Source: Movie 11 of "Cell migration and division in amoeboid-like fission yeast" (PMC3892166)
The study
The authors ask what the cell wall does in shape and division of Schizosaccharomyces pombe. They delete pck2, a protein kinase C homologue needed for cell wall synthesis, digest the wall enzymatically, and let the cells recover in sorbitol, an osmotic stabiliser. These "RP-pck2Δ" cells rebuild only a weak or partial wall.

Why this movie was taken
It is part of the description of nuclei in RP-pck2Δ cells. Cells express Cut11-GFP (nuclear envelope, presumably green) and Rlc1-tdTomato (myosin light chain, marking the actomyosin ring, presumably red). The spindle is not labelled. Each frame is a maximum projection of several focal planes, in one merged panel. No drug is mentioned. The legend gives 20 min intervals and 120 min in total, but the file has 13 frames, so the frame interval is uncertain. No clock or scale bar is visible.

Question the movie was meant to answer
How do the position and shape of the nuclei change over time relative to the cell body and the myosin signal?

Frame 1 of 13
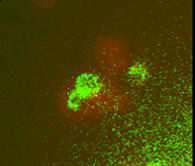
Fission yeast is normally a rod, held in shape by a stiff wall, with microtubules pushing against the cell ends to keep its nucleus central. Mitosis is closed: the nuclear envelope stays largely intact, elongates with the spindle and splits in two. The nucleus helps place the actomyosin ring, which then constricts as new septum wall is laid behind it. These cells lack Pck2, which promotes wall synthesis, and have only a weak wall, so the movie asks how nuclei behave where rigid shape and wall-supported division are compromised.

Cut11-GFP, a nuclear pore protein, outlines a large nuclear lobe touching a smaller one, with the strongest signal where they meet, and a third, separate nucleus lies some distance away. The touching pair could be one misshapen or dividing nucleus, or two nuclei pressed together or overlapping in the projection; one frame cannot decide. Rlc1-tdTomato is mostly a diffuse haze around the pair and in neighbouring patches, so most myosin is probably cytoplasmic, but one small focus, much narrower than a nucleus, already stands out beside the junction of the two lobes. It could be a myosin cluster or a scrap of ring; no encircling ring is visible. The haze suggests a broad, irregular cell body rather than a rod, but no cell boundary is resolved, so whether all the nuclei share one cytoplasm remains open.

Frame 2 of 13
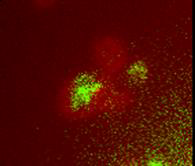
The touching nuclei appear to be changing shape or shifting against each other without moving apart. The two lobes keep roughly their earlier footprint, but their Cut11-GFP outlines are less distinct. The strongest envelope signal now forms a compact mass where they meet, with a short arm reaching toward the small myosin focus beside the pair. A soft or rotating envelope, or greater overlap of two nuclei in the projection, could produce this. The lobes have not separated, which gives no support to anaphase, when a lengthening spindle would normally drive them apart, though the uncertain interval and unlabelled spindle prevent ruling out mitosis.

The separate nucleus holds its place, so the cells have not drifted as a group. The Rlc1-tdTomato focus stays in nearly the same spot, at the tip of the Cut11 arm, within otherwise diffuse haze and with no ring. The apparent rise in the haze and the dimmer Cut11 affect the whole field, background included, so they probably reflect bleaching or display scaling rather than myosin recruitment or pore loss.

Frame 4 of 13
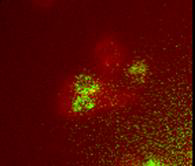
The touching nuclear lobes are resolving into two more distinct bodies. Cut11-GFP, bright across the junction before, now marks two rounded lobes with a narrow, dimmer waist between them. The pair's overall length has barely changed, so I see no sign of the lengthening that an anaphase spindle normally produces. Two nuclei sliding or turning to overlap less in the projection fits best, which suggests that the compact mass seen earlier was partly overlap. A single nucleus pinched into two lobes remains possible, since a continuous envelope across the waist cannot be excluded.

The small Rlc1-tdTomato focus stays beside the waist, overlapping the Cut11 edge there and standing well above the diffuse haze. Because it has kept almost the same place while the lobes changed around it, it is probably a real myosin structure, a cluster or a fragment of a ring, rather than stray signal from the nuclear edge. It is too small to call a ring, no constriction is visible in the surrounding haze, and the separate nucleus stays put.

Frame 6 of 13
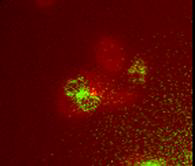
The touching nuclei have swung around each other while staying in contact. Their common axis is now tilted, and Cut11-GFP outlines two lobes with dimmer interiors, as expected of intact envelopes. The motion was not a steady separation: the lobes merged into an irregular mass before becoming distinct again, and the pair is not clearly longer. The dim waist I described earlier was therefore transient, since the junction is again the brightest Cut11 site. Two envelopes pressed together or overlapping in projection would explain this, although one folded, two-lobed nucleus would too. A weak wall and rounded cell may leave nuclei less constrained, but what turns them is unknown.

The Rlc1-tdTomato concentration persists and is now clearer in the cleft between the lobes, making a real myosin cluster more likely. It lies on one side only, so it could be a partial ring or a cortical patch. No encircling band or furrow is visible, so nothing shows it pinching the nuclei. The separate nucleus remains in place.

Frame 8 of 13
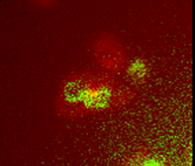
The paired nuclei are beginning to draw apart while they go on turning. Over these two intervals the pair's axis swings about another 30 degrees in the same sense as before, its end-to-end length grows by roughly a quarter to a third, and the centres of the two lobes move further apart, although Cut11-GFP still joins them. The lobe nearer the separate nucleus does most of the reshaping: its envelope first sends out a short, pointed extension past the myosin cluster, then broadens into a notched body with the cluster in the notch. The lengthening could be less overlap between two nuclei or the start of a division; it is too slight and irregular to identify a spindle.

The Rlc1-tdTomato spot hardly moves while the Cut11 outline shifts around it, so the myosin is probably anchored, perhaps at the cortex, rather than carried by the nucleus. The notch could mean that the nucleus is bending around an obstacle or being indented by a partial ring, but overlap with another nucleus or lobe in the projection could look the same.

The other lobe stays attached and keeps its outline. The cleft that I placed between the two original lobes now lies within the broadened body, which weakens the idea of myosin dividing that pair. No encircling ring appears, and the separate nucleus holds its place.

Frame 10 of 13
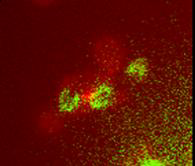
The joined nuclei have come apart into two bodies, with myosin lying between them. Cut11-GFP that bridged the notched body first disappears from the middle, leaving two compact outlines; the nucleus farther from the separate one then shifts sideways and slightly away. The gap persists, so this is more than the earlier brief dimming. It fits either the end of a nuclear division or two nuclei losing contact, and the short separation, with no drawn-out envelope bridge, does not look like normal anaphase.

The Rlc1-tdTomato cluster now spans much of the gap as a compact mass. I had thought its position argued against a role between this pair; that now needs reopening. It could be a collapsed or partial ring, though no furrow shows that the cell is dividing.

A rounded myosin haze has appeared beyond the shifted nucleus, perhaps cytoplasm bulging where the wall is weak, or a neighbouring cell entering focus. The separate nucleus stays put.

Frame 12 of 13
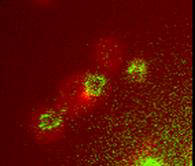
The nucleus farther from the separate one appears to have squeezed through a narrow neck into the rounded bulge. Its Cut11-GFP outline first became an hourglass, with one small lobe still in the main body and a fainter one inside the bulge. It then re-formed as a single oval within the bulge, trailing a short tail toward the neck. Because the two lobes did not persist, passage through a constriction fits better than another nuclear division, and it shows how far the envelope can deform.

Cytoplasm is moving the same way. The bulge's Rlc1-tdTomato haze nearly doubled in area, while the main body lost about a fifth of its haze area and the tapering extension at its opposite end withdrew completely. A bulge that grows as the rear empties is probably continuous with this cell, which weakens my alternative of a neighbouring cell coming into focus. Outflow through a weak spot in the wall may therefore be carrying the nucleus, though microtubule pushing is possible.

The myosin cluster stayed beside the other nucleus, now rounder and shifted by about half its own width, rather than at the neck, so no visible ring accounts for the squeezing. The separate nucleus held its place.

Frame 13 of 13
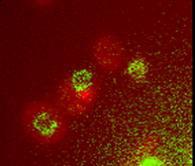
The nucleus that entered the bulge has relaxed. Its Cut11-GFP outline is rounder, the tail toward the neck is gone, and it sits slightly deeper, with only a dim, notched side facing the neck. This rounding supports squeezing that deformed the envelope without lasting visible damage. The surrounding Rlc1-tdTomato haze has spread over an area about 40% larger while the main body's has shrunk by about a quarter, so the bulge is probably still filling with cytoplasm, although the width of the neck is not resolved.

The nucleus left in the main body has moved by more than half its width past the myosin cluster, which hardly moved, again suggesting that the cluster is anchored. It travelled across the shrinking body while the other nucleus only edged deeper into the bulge, so the two took clearly different directions. Their spacing barely changed, so a spindle pushing them apart is unlikely in this interval. The cluster now lies to one side of the line between them, weakening my suggestion that it was a ring dividing the pair.

No encircling ring or completed division is visible. The separate nucleus remains in place. Overall, these nuclei deform and relocate with an irregular, probably poorly confined cell body; whether the original pair arose by division stays unresolved.

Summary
In rod-shaped fission yeast, a stiff wall and microtubules keep the nucleus central, and the actomyosin ring divides the cell as septum wall is laid. Here, with a weak wall, Cut11-GFP nuclei moved and deformed within an irregular body. Times are uncertain: 13 frames over 120 min implies 10 min steps, while the stated 20 min steps imply 240 min.

In frames 1–8 (0–70 or 0–140 min), two touching nuclei, or lobes of one, turned around each other, and from frame 6 they drew apart. A small Rlc1-tdTomato focus lay beside them from frame 1 and was clearer from frame 6. By frame 10 (90 or 180 min) the nuclei had separated with myosin between them, and a bulge had appeared. Around frames 11–12 (100–110 or 200–220 min) one nucleus apparently squeezed into the bulge, then rounded by frame 13 (120 or 240 min). Meanwhile the main body's opposite end withdrew and its haze area fell by over 40% from frame 9, so cytoplasm probably flowed into the bulge. No complete ring was visible.

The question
The movie answers partly. Nuclear shape changes from touching lobes (frames 1 and 4) to a notched body (8), separate outlines (10), a transient hourglass (about 11–12) and round nuclei (13). Position also changes: the pair's axis swings through roughly half a turn, one nucleus enters the bulge, and the other passes the nearly stationary myosin cluster. The cluster lies beside the junction at first, in a notch in frame 8, between the nuclei in frame 10 and to one side in frame 13, so its relation to them is not fixed. A third nucleus stays put. The early pair already covers about as much area as the two later nuclei, which favours two nuclei from the start. The cell edge is seen only as haze and the spindle is unlabelled, so the movie cannot show whether the pair arose by division or what force moved them. Spindle-independent nuclear fission, which needs actin and makes no dumbbell, is known in fission yeast (PMC2953530).

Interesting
1. The bulge fills while the main body empties from its far end. Pressure-driven outflow through a weak wall could carry the nucleus along. I am fairly confident of the transfer, since gain and loss coincide and another movie of these cells shows a protrusion filling through a narrow neck; the driving force is a guess. Nuclei can also move toward growing tips using actin cables (PMC8015250). Changing sorbitol concentration would test pressure; depolymerising microtubules or actin separately would test the others.

2. The nucleus rounds up soon after its hourglass stage, which suggests a deformable envelope that recovers. I am fairly confident of the shape change, but not of envelope integrity, because Cut11 does not report leakage. A nuclear-localised fluorescent protein, imaged faster in three dimensions, would show any leak.

3. The myosin cluster drifts by less than half a nuclear width in the whole movie while nuclei move past it. It could be a cortically anchored, incomplete or collapsed ring, or an aggregate unrelated to division; other movies of these cells show rings sliding and collapsing, sometimes beside paired nuclei. I am confident that it persists, but unsure of its identity. Imaging it with actin, a ring anchor such as Mid1, a spindle marker and a septum stain would help; photobleaching would test whether its myosin exchanges.

